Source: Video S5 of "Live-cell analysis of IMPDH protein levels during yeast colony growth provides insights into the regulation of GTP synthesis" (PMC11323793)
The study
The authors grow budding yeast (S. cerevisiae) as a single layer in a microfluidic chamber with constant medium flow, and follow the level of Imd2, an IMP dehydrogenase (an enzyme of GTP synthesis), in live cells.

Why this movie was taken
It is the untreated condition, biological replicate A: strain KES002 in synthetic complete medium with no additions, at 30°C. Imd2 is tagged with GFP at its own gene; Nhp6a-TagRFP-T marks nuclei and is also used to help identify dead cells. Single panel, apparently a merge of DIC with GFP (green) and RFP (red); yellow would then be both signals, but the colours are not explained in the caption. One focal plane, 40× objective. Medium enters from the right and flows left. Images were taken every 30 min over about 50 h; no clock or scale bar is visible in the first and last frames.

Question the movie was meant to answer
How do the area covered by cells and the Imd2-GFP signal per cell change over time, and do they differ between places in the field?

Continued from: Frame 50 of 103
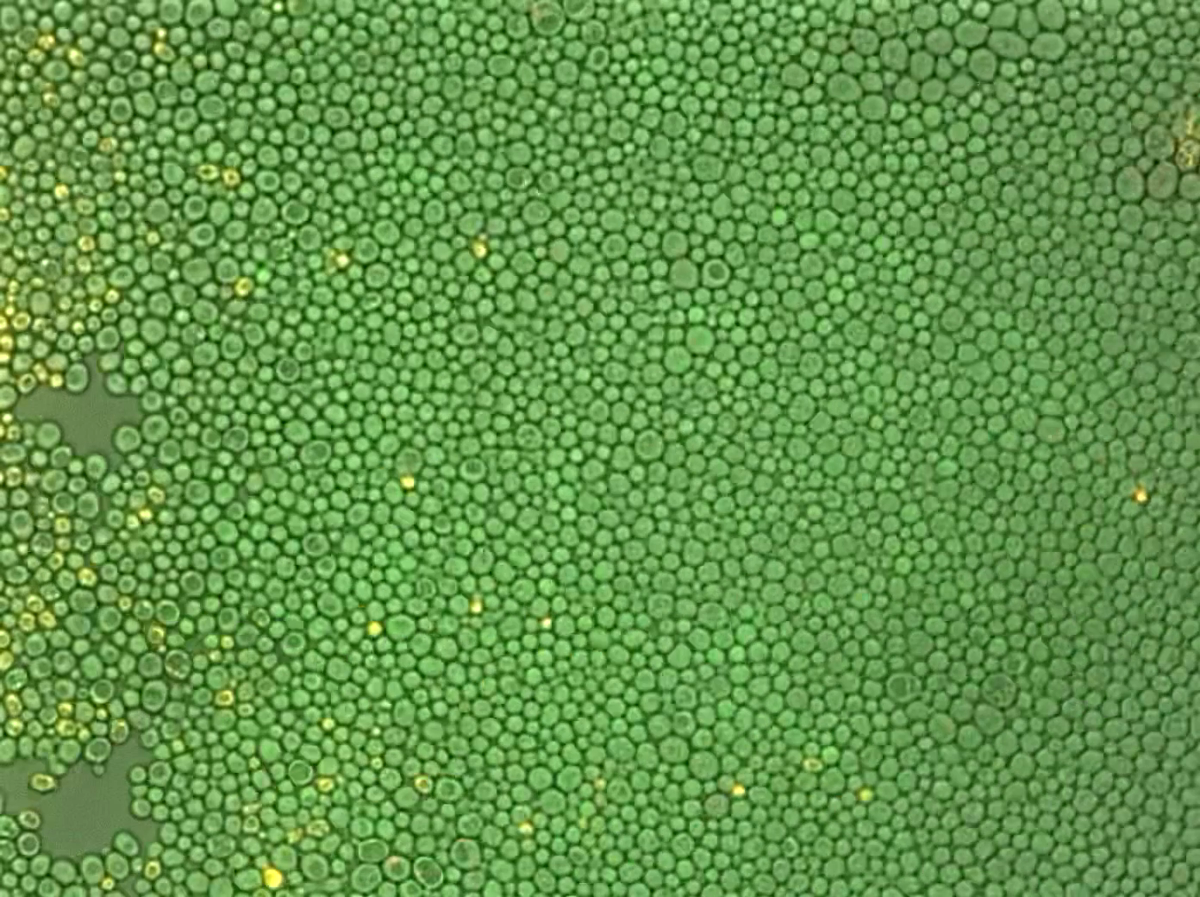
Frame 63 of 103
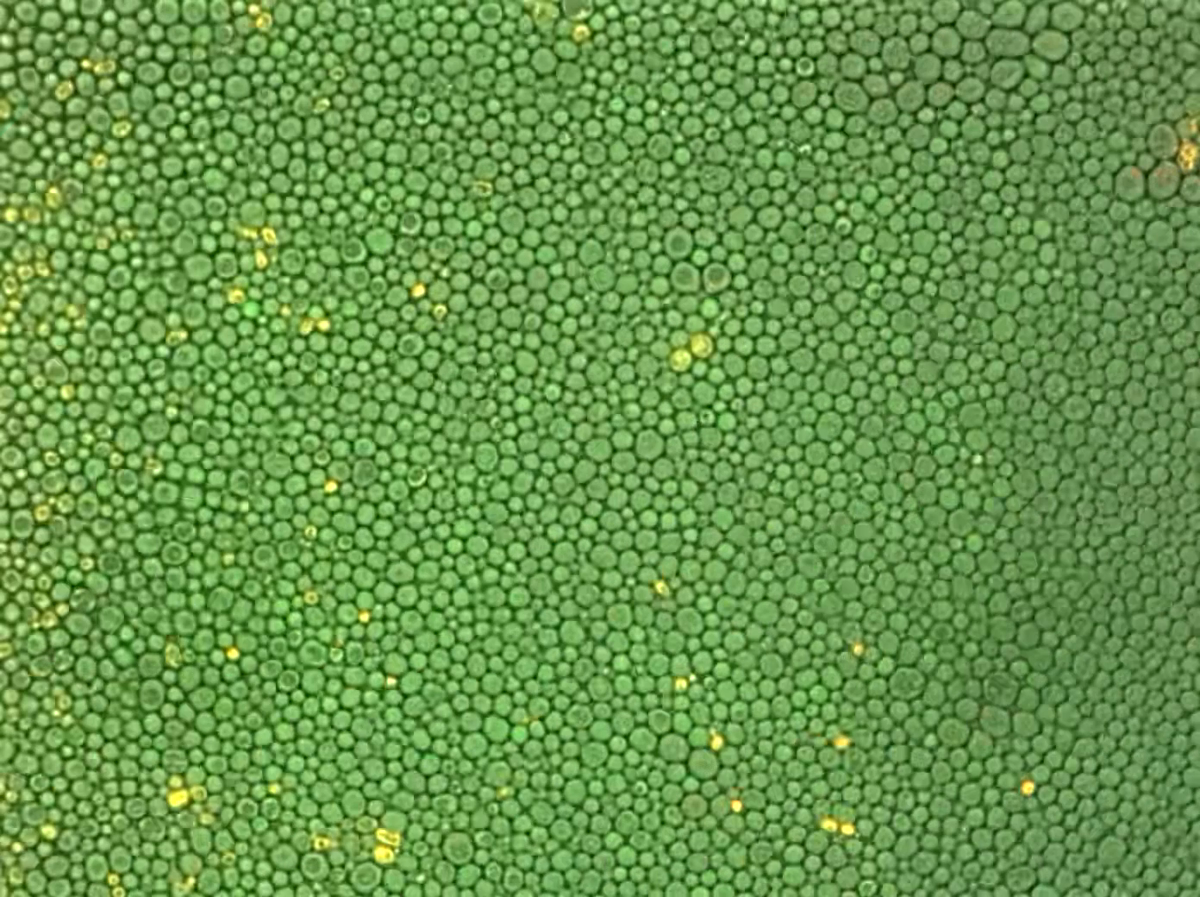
The yeast close the last gaps within an hour, and the refilled monolayer then redirects its growth toward the inlet. While space is open, dead tracers downstream of mid-field move toward it by up to about one cell diameter per hour; most then slow to a fraction of that. Farther upstream near the base, one tracer first drifts slightly downstream, then reverses and travels several cell diameters against the medium. Cells near mid-field barely move. Closing the gaps probably raised resistance downstream, so growth pressure escapes toward the inlet; faster division in fresher medium could add to the asymmetry.

Two large mid-field cells turn granular and pale-rimmed and then brighten in both channels over two to three hours, probably dying nearly in place. The crowd of dead cells at the downstream edge thins slightly, through export or fading, while their number doubles in the neighbouring part of the sheet, so no single place measures the death rate.

Imd2-GFP shifts: it rises in the downstream cells, falls a little toward the inlet, and now peaks in the downstream part instead of mid-field. A guanine-treated sheet stays low everywhere, and near the inlet these cells come close to that level. The gradient fits moderate Imd2 induction that grows as cells lie farther from fresh medium.

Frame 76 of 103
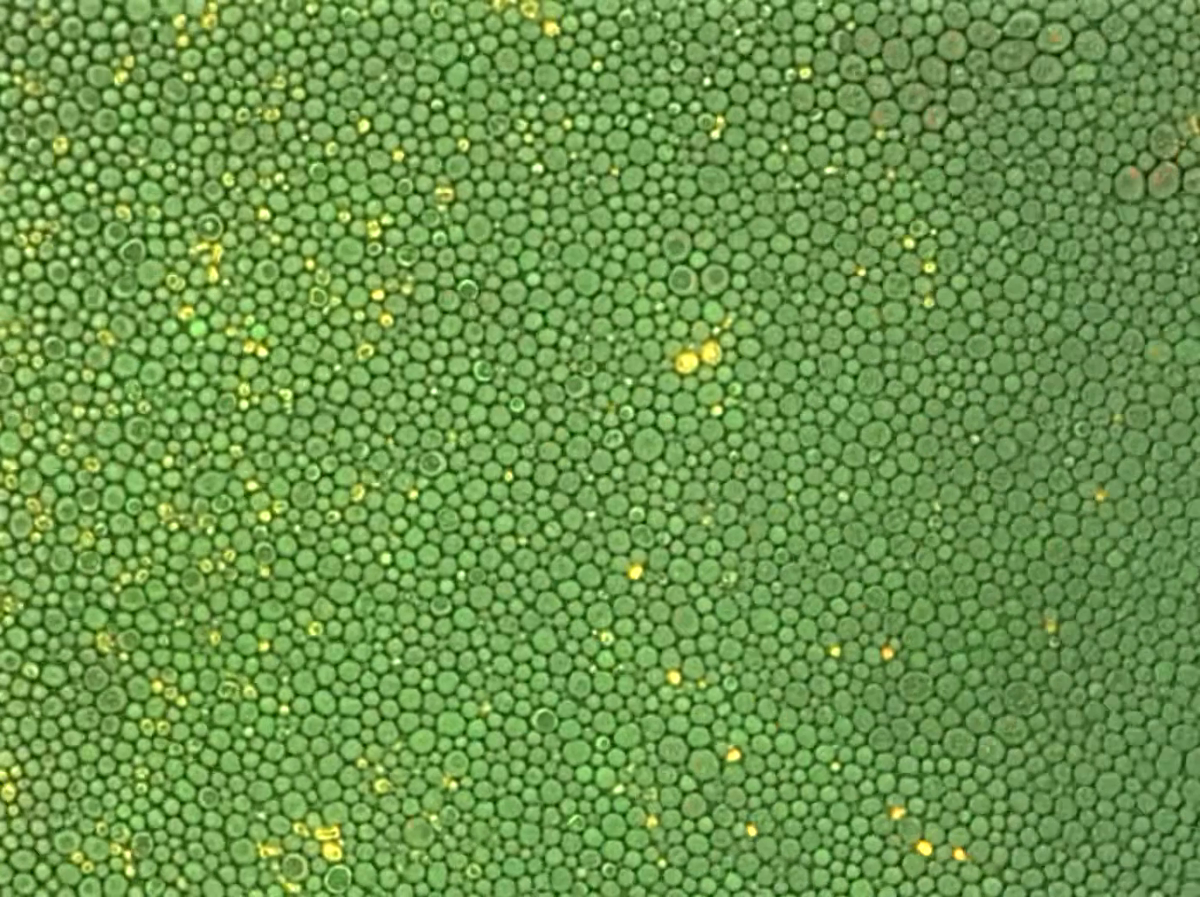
The packed yeast keep growing and exporting cells both ways, but death now spreads through the sheet. Small cells bright in both channels increase by more than a third in the already affected downstream part and at least double in and around mid-field. Cells with dark interiors and pale rims also become commoner; some are probably dying. Neighbours entering from mid-field were mostly healthy while older corpses drift out, so accumulation alone cannot explain the rise. Many cells probably die locally, perhaps from prolonged crowding or used medium.

Near the base, one dead tracer travels about six cell diameters toward the inlet in roughly 3 h, and another moves about five downstream, so expansion persists. The two large mid-field cells brighten further within about 2 h, then stay lit in place, supporting death while pinned.

Imd2-GFP dims slightly and broadly but keeps its downward gradient toward the inlet, and away from the inlet it stays clearly above a guanine-treated sheet. The moderate induction therefore persists at a somewhat lower level; bleaching or less Imd2 could explain the dimming. One downstream cell bright mainly for Imd2-GFP stays so throughout, suggesting lasting cell-to-cell variation.

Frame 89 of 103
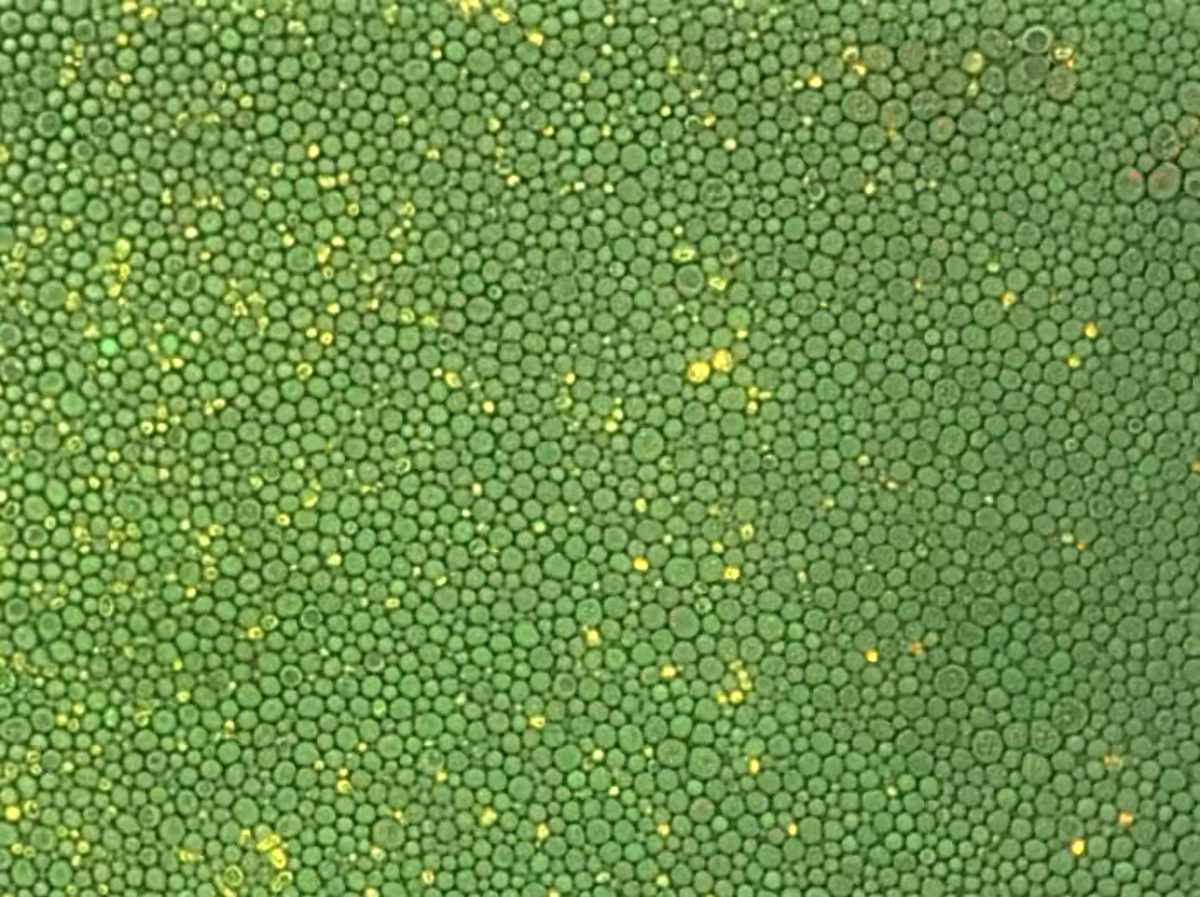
The yeast now add new area mostly on the inlet side, where medium is freshest. In the upstream half, dead tracers close to mid-field move one to three cell diameters toward the inlet in 6.5 h, while those farther out move about seven, so distances along the flow from mid-field cells to the outermost ones grow by more than half. Downstream of mid-field, spacings grow by only about 15%, and drift there has not slowed further since the previous note: tracers in the outermost part move about three to four cell diameters. Expansion downstream is therefore slow but sustained, and far below its pace before the sheet broke open. Upstream uptake probably leaves those cells short of nutrients, though packing pressure may limit growth too. Local spacing does bear on division, so tracers are useful even in a full field.

Death spreads into the nearly still mid-field, where new clusters of small cells bright in both channels appear and little export clears them. Several large pinned cells near the inlet develop the same signal, so used medium cannot be the only cause.

Imd2-GFP declines slightly further but keeps rising with distance from the inlet, and it remains above a guanine-treated sheet. One Imd2-bright downstream cell persists while its bright neighbour dims, which uniform bleaching alone would not explain.

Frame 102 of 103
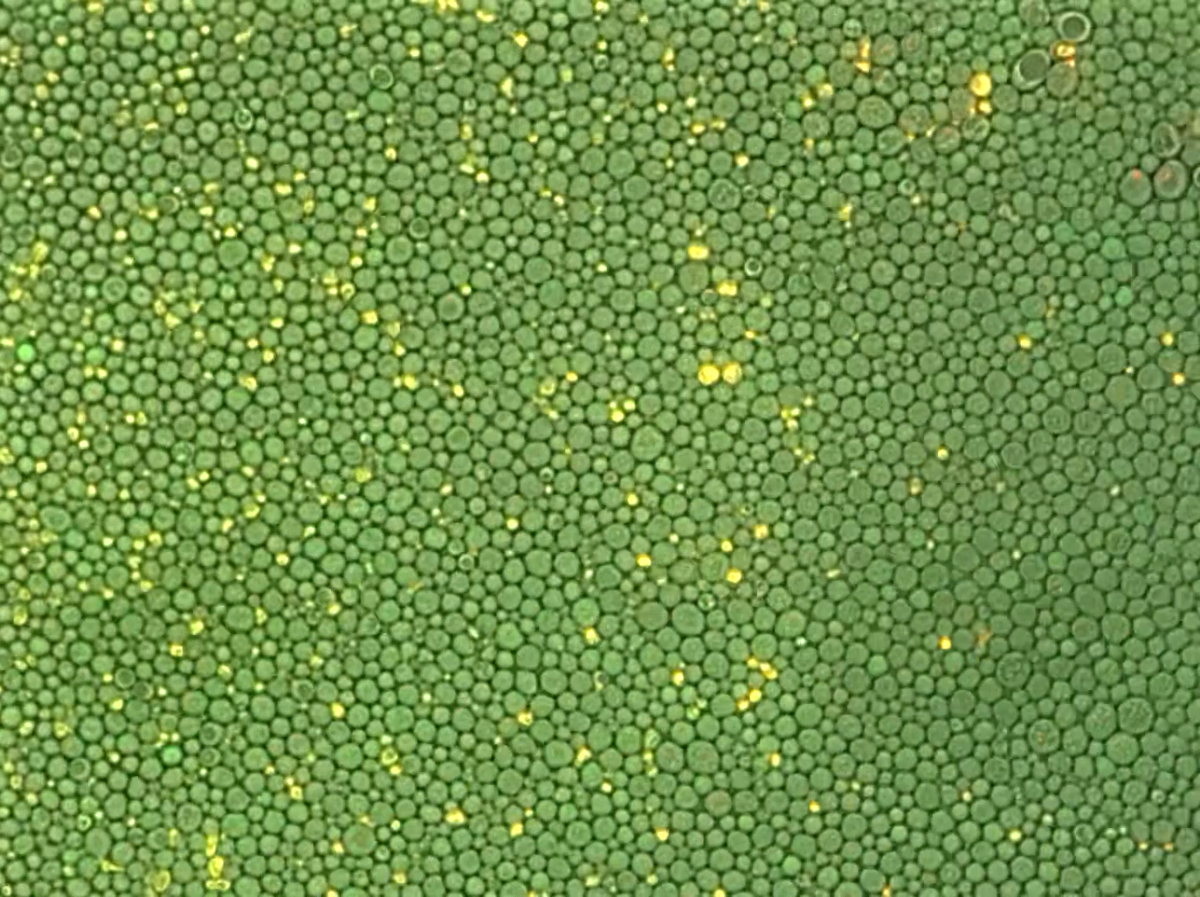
The yeast end in a slow state split along the flow: cells on the inlet side still multiply, while the rest of the sheet barely grows. Dead tracers in the upstream half move about three to four cell diameters toward the inlet when they stay in view, more the nearer they are to it, and spacings from mid-field cells to the outer ones grow by roughly 30–45%. Downstream spacings grow by about 15%. This again fits first access to fresh medium, perhaps with easier escape of cells on that side.

Death seems to level off downstream, where corpses are about as numerous as before despite continued export, although fading could hide new ones. A few large pinned cells near the inlet and smaller mid-field ones brighten in both channels, probably dying.

The long-lived Imd2-bright cell drifts to the downstream edge undimmed, with no bright daughters visible, so it is probably not dividing and diluting its Imd2-GFP. From other work, some yeast express IMD2 even when GTP is not depleted (PMC13220337), so its brightness need not mean starvation. Elsewhere Imd2-GFP barely changes: it stays moderately above a guanine-treated sheet, more so away from the inlet. The crowded cells therefore probably live with a somewhat lowered GTP supply, without a further rise in Imd2.

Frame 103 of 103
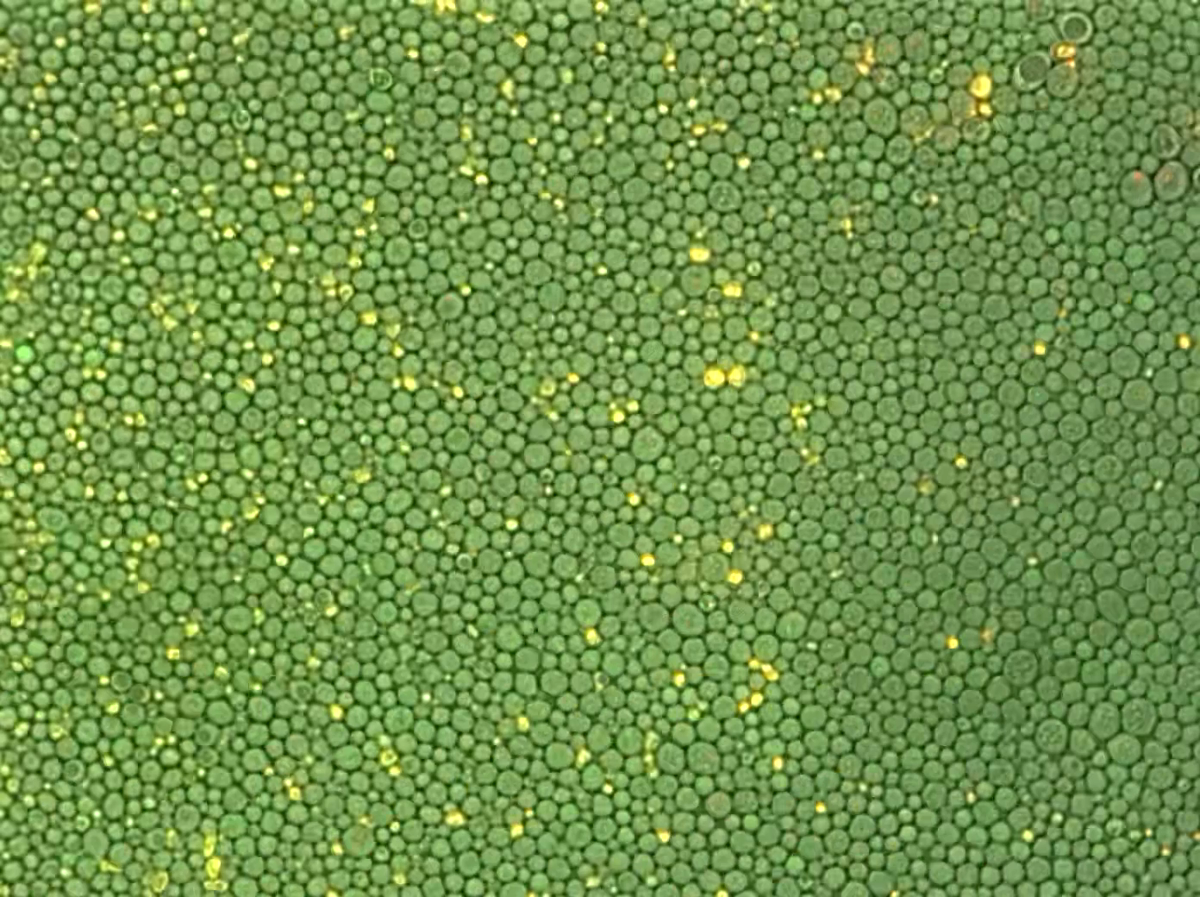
The yeast change little in this last half hour: division continues mainly on the inlet side while the rest of the sheet is almost static. Dead tracers in the middle lane of that side move about two-thirds of a cell diameter against the medium, while those near mid-field hardly move and those downstream drift only slightly outward. Motion also varies across the flow, since tracers toward the base mostly move less and the large, probably pinned cells nearest the inlet stay put. Growth pressure is therefore probably relieved along the least obstructed lane, so a tracer's speed reflects local resistance as well as division and fresh-medium access.

No clear wave of new death appears. A few cells near the inlet look slightly richer in Imd2-GFP, but they travel with their neighbours and do not brighten, so this is probably variation between cells. The long-lived Imd2-bright cell remains bright at the downstream edge.

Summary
Imd2 helps make the GTP that dividing yeast need, and GTP shortage is known to raise its expression. About ten budding groups found the field, but an upstream colony arriving at about 6.5 h does most of the filling, and the monolayer is nearly complete by 13.5 h. Growth pressure then pushes cells outward both ways, even against the medium by 20 h, while some large cells stay put, probably pinned by the ceiling. Meanwhile Imd2-GFP rises in the crowded sheet to about twice the background-corrected level of guanine-treated cells, most strongly around mid-field at about 20–21 h. At 21–21.5 h the sheet suddenly breaks open, loses about a sixth of its cells and reshuffles the small ones that remain, probably by detachment and flushing. The upstream sheet refills most gaps by 24.5 h and the rest by about 25.5 h, while isolated downstream cells barely grow. By 37.5 h cells bright in both channels, probably dead, are common downstream, and by 44 h they extend into mid-field. Growth persists mainly on the inlet side until 51 h, which suggests upstream cells use up the medium. Imd2-GFP then dims moderately but stays above the guanine-treated level away from the inlet.

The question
Mostly, in relative terms. Covered area rises from a few percent (frame 1) to nearly complete (frame 28), drops abruptly (frame 44), recovers soon after frame 50 and stays full (frames 76 and 103). The loss is mostly downstream and along the base, and the other untreated replicate does not show it. Area tracks filling and detachment, but not division once the field is full.

Imd2-GFP per cell starts near the guanine-treated level in the founders. Packing alone raises the measured signal, since guanine-treated sheets brighten too, but the untreated sheet rises well above that. It peaks around mid-field (frames 41–43), drops with the rupture (frame 44) and later settles into a gradient, highest downstream and close to the guanine level near the inlet (frames 63 to 103). The guanine-treated sheet stays low and nearly even along the flow, so uneven illumination cannot explain this, and the second untreated replicate also brightens and ends highest away from the inlet. The comparison assumes the movies are displayed alike. The later decline may reflect less Imd2 or bleaching. Segmented raw intensities, excluding dead cells, would give the true size of the change.

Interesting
1. Imd2 rises with crowding and distance from the inlet, without any drug (frames 25–43 and 63). Cells farther along the flow probably receive medium already depleted of guanine precursors, or of something that lowers GTP. Fairly confident in the rise, less so in cause. The DAPI movie fits a solute gradient: diffuse staining of the sheet builds up mainly in the inlet half over 160 min. Test with faster or reversed flow, and with spent medium with and without guanine. Isolated downstream cells also stay nearly arrested for about 2.5 h beside open space (frames 44–50), though damage during detachment could explain that.

2. Probable death spreads from downstream into mid-field (frames 76–103), yet large, probably pinned cells near the inlet also gain the signal. The DAPI movie appears to continue this very field, and nearly all two-channel cells around mid-field take up the dye strongly, which supports their being dead; fewer do so at the downstream edge, where the dye may not arrive. Guanine-treated sheets also accumulate such cells, so GTP shortage is unlikely to be the main cause. Used medium and prolonged compression or age may both contribute. Test with different chamber heights and flow rates, and reduced light exposure.

3. One cell bright mainly for Imd2-GFP stays undimmed for about 24 h among dimmer neighbours, without obvious bright daughters (frame 55 to the downstream edge in frame 103). It may have stopped dividing and kept its Imd2, be short of GTP, or be one of the cells that express IMD2 independently of GTP, as reported elsewhere (PMC13220337). Low confidence, from one cell. Test with lineage tracking, a constitutive fluorescent control, and guanine addition.

